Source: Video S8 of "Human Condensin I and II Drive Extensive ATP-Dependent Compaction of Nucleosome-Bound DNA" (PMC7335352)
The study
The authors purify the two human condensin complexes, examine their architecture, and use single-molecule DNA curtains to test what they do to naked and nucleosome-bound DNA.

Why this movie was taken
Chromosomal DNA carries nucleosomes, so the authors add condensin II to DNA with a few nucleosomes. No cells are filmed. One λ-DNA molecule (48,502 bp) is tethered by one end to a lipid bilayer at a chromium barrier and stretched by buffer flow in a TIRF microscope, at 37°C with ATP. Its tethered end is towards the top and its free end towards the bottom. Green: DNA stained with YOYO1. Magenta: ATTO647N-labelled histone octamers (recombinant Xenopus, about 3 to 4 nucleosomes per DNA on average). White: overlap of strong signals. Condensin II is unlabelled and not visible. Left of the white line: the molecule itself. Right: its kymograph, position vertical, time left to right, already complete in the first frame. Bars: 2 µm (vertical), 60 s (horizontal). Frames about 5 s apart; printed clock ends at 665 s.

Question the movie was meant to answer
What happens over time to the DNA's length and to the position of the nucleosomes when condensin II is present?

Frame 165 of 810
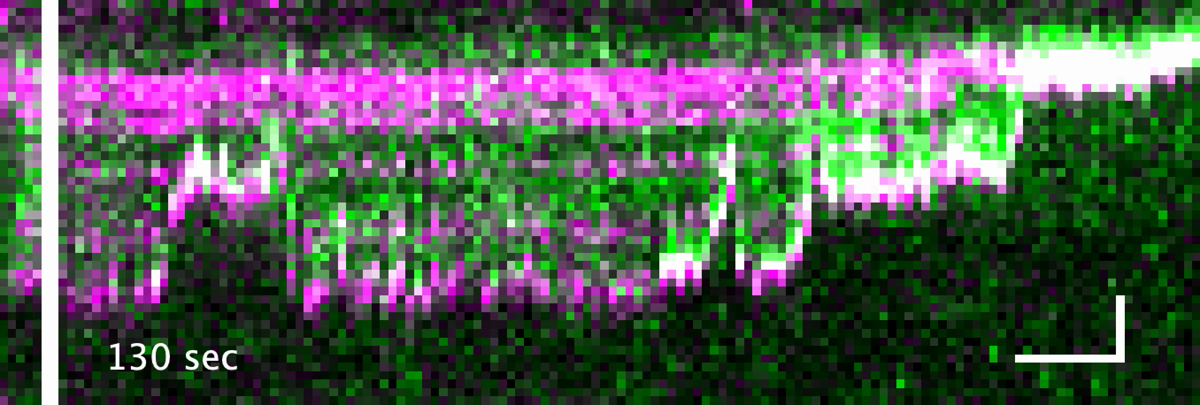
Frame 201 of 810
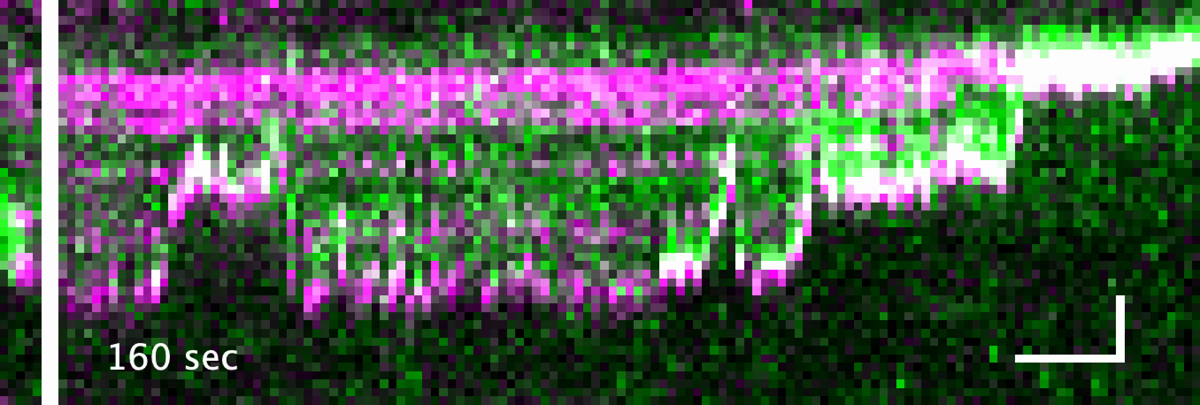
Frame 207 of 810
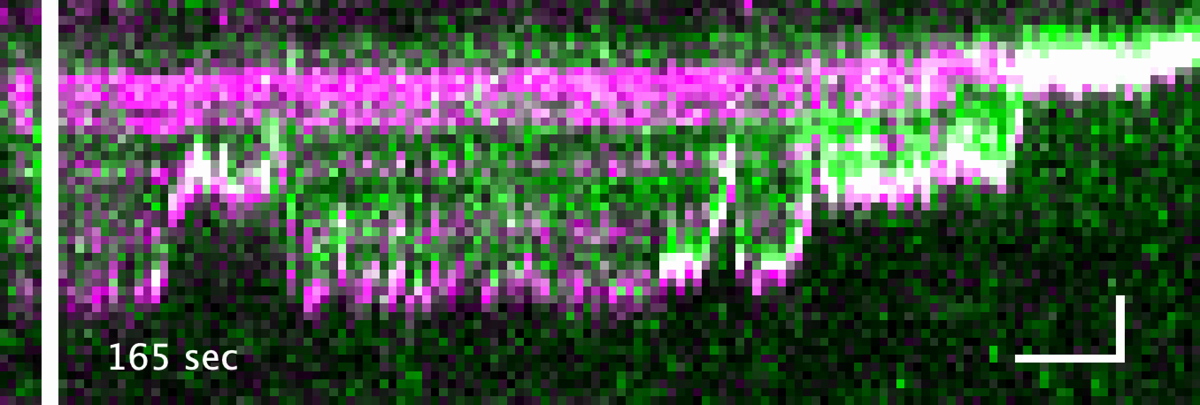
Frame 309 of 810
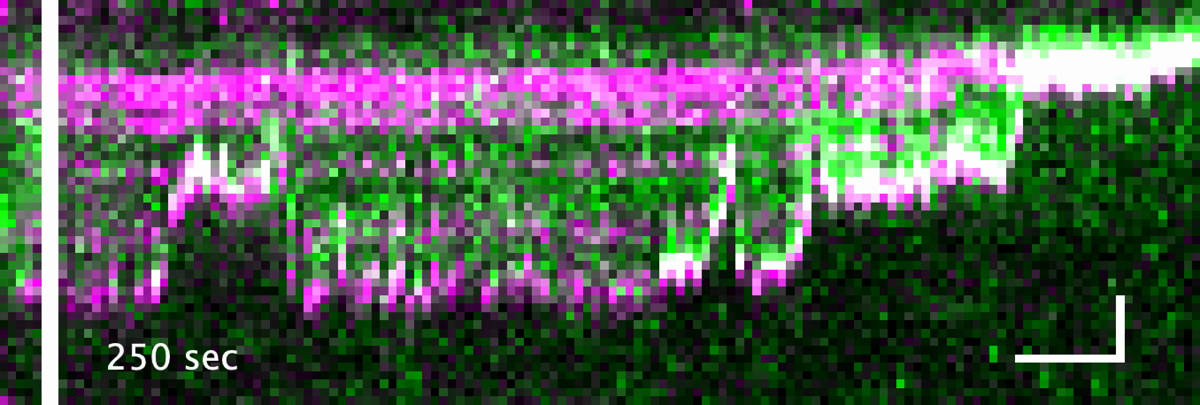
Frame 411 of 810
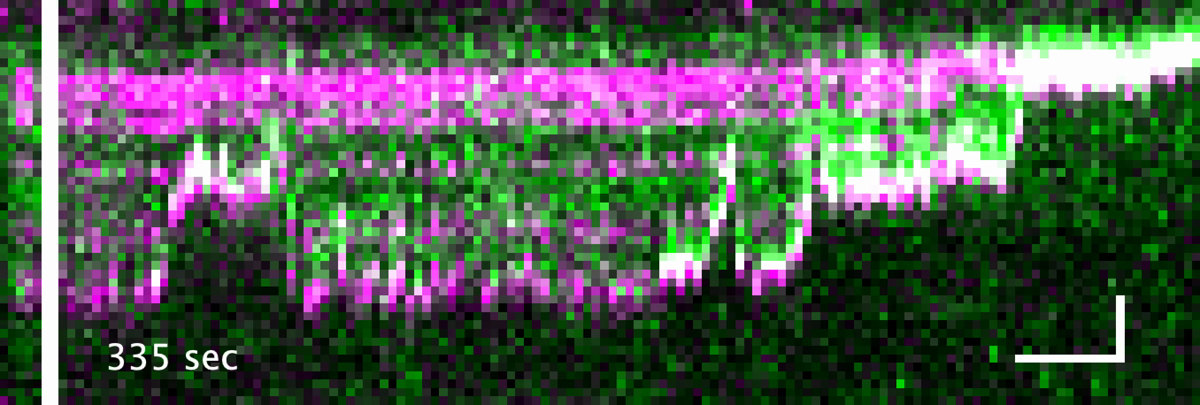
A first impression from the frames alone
Recovery takes over 200 s after the full release but only about 15 to 30 s after the partial one. Frames: after release at 130 s the DNA stays extended until an end cluster forms near 350 s. After release at 395 s a cluster is still present or re-forms by 410 s, and shortening resumes by 425 s. Inference: condensin II or a bound DNA structure may survive the partial release and act as a memory that shortcuts a slow loading or nucleation step. Alternatively, more condensin II has simply accumulated on the DNA by then. These give different predictions, and the notes treat the releases separately without comparing their recovery times.

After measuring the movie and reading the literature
DNA re-shortens sooner after partial than full release
One DNA molecule took about four minutes to start shortening again after a full release but about half a minute after a nearly full one; with one event of each kind this could be chance, and the condensin was not visible, so the cause is untested.

The deciding tests could not be run: condensin II is unlabelled here, free protein is never washed out, and there is one full and one partial release in one molecule. The one test that could be run, whether the end cluster survives the second release, did not show survival: tip signal at 395-405 s is no higher than on cluster-free DNA.

The timing contrast itself is real in this molecule. After the first shortening the DNA is back at full length by 145 s. A stable end cluster appears at 355 s and shortening starts about 380 s, some 245 s after release. The second release takes one 5 s frame at 395 s; a cluster is clear from 410 s and shortening restarts about 430 s, some 35 s later.

The second release returns the end to where it was just before that run: row 34.2 against 34.3, with 36.8 at full extension shortly before. Against earlier baselines of 35.5-35.8 the shortfall is only 1.3-1.6 rows, so 'partial' is modest. The delay from cluster to shortening is alike both times, 25 and 20 s; the difference is in how long the cluster takes to appear.

Retained condensin II is my first choice, at about 45%. Yeast condensin stays bound after DNA is pulled open and recompacts it with ATP alone; human condensin II has a 280 s half-life on DNA. Yet in Video S4, where labelled condensin II stays tracked, one partial loss is followed by restart in 15-20 s, one after about 80 s, and one by none in about 100 s. Retention permits fast restart but does not ensure it.

Chance is close behind. Two exponential waits differ this much 13-25% of the time, and the comparison was picked after the fact. In Video S7, with condensin I, two of two near-full returns restart in about 40 s. In Figure S3, three of three molecules in which I saw a bright tip after a release waited about six minutes or more. Figure S2F goes the other way, with a quick restart after a drop. Protein accumulating over time also remains possible.

The paper plots this kymograph in Figure 7A and classifies releases, but I found no recovery times. What is left as new is one unreported pair of intervals without an established cause: ordinary in kind, and of low interest until counted in the authors' many molecules.

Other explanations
1) Chance in stochastic starting, about 35%. For: P = 0.13-0.25 with n = 1 against 1; lags spread over 20 min in the paper; S7 near-full returns restart in about 40 s in 2 of 2; Fig S2 full releases wait anywhere from about 1.4 min (D) to 4-5 min (B). Against: the second return stops at the cluster-bearing length.
2) More condensin II bound later in the run, about 15%. For: in S7 the first wait in view (128 s) exceeds the later two (about 40 s); later compaction in S8 goes on to the barrier. Against: S7 is condensin I; only one or two condensin I complexes per DNA were counted by photobleaching (29 events). Elapsed time and release size are confounded here.
3) Artefact, about 5%. Regular frame steps and a steady tether band argue against repeats or drift. A brief flow change cannot be excluded from one molecule; YOYO1 saturation prevents measuring DNA kept in the cluster.

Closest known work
PMC5709735 (opened), nearest: yeast condensin in magnetic tweezers stays on DNA after forced full decompaction, and ATP without new protein restarts compaction (N = 28 experiments); pre-bound condensin gave a shorter lag, not statistically significant. Same: retention and a possible skipped binding step. Differs: yeast, forced rather than spontaneous, no nucleosomes, no full-against-partial comparison.
PMC7335352 (source, opened): release and reversal classes, labelled condensin II followed through reversals; no recovery times.
PMC5660149, PMC7316503, PMC10132971, PMC7793625: seen in searches only, not opened.
Left as new: one unreported pair of recovery intervals for human condensin II on nucleosome-bound DNA, with no established cause.

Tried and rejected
Cluster survival at 395-405 s by tip/mid ratio, terminal green sum and smoothed peak: at or near baseline in three frames, so not claimed; the ratio does detect the 355-380 s cluster. First threshold edge finder: noisy, replaced by a step fit, which still fails on single columns (S8 140 s; S7 about 258-262, 276 and 282 s), so S7 times were also read by eye. Splicing or repeated frames: none found. Failed starts in the long wait: transient bright tips at 150-165 and 210 s not counted, because ATP-hydrolysis-mutant panel S2I also shows brief bright tips. General rule that a residual cluster means fast recovery: rejected on Fig S3 and S4.

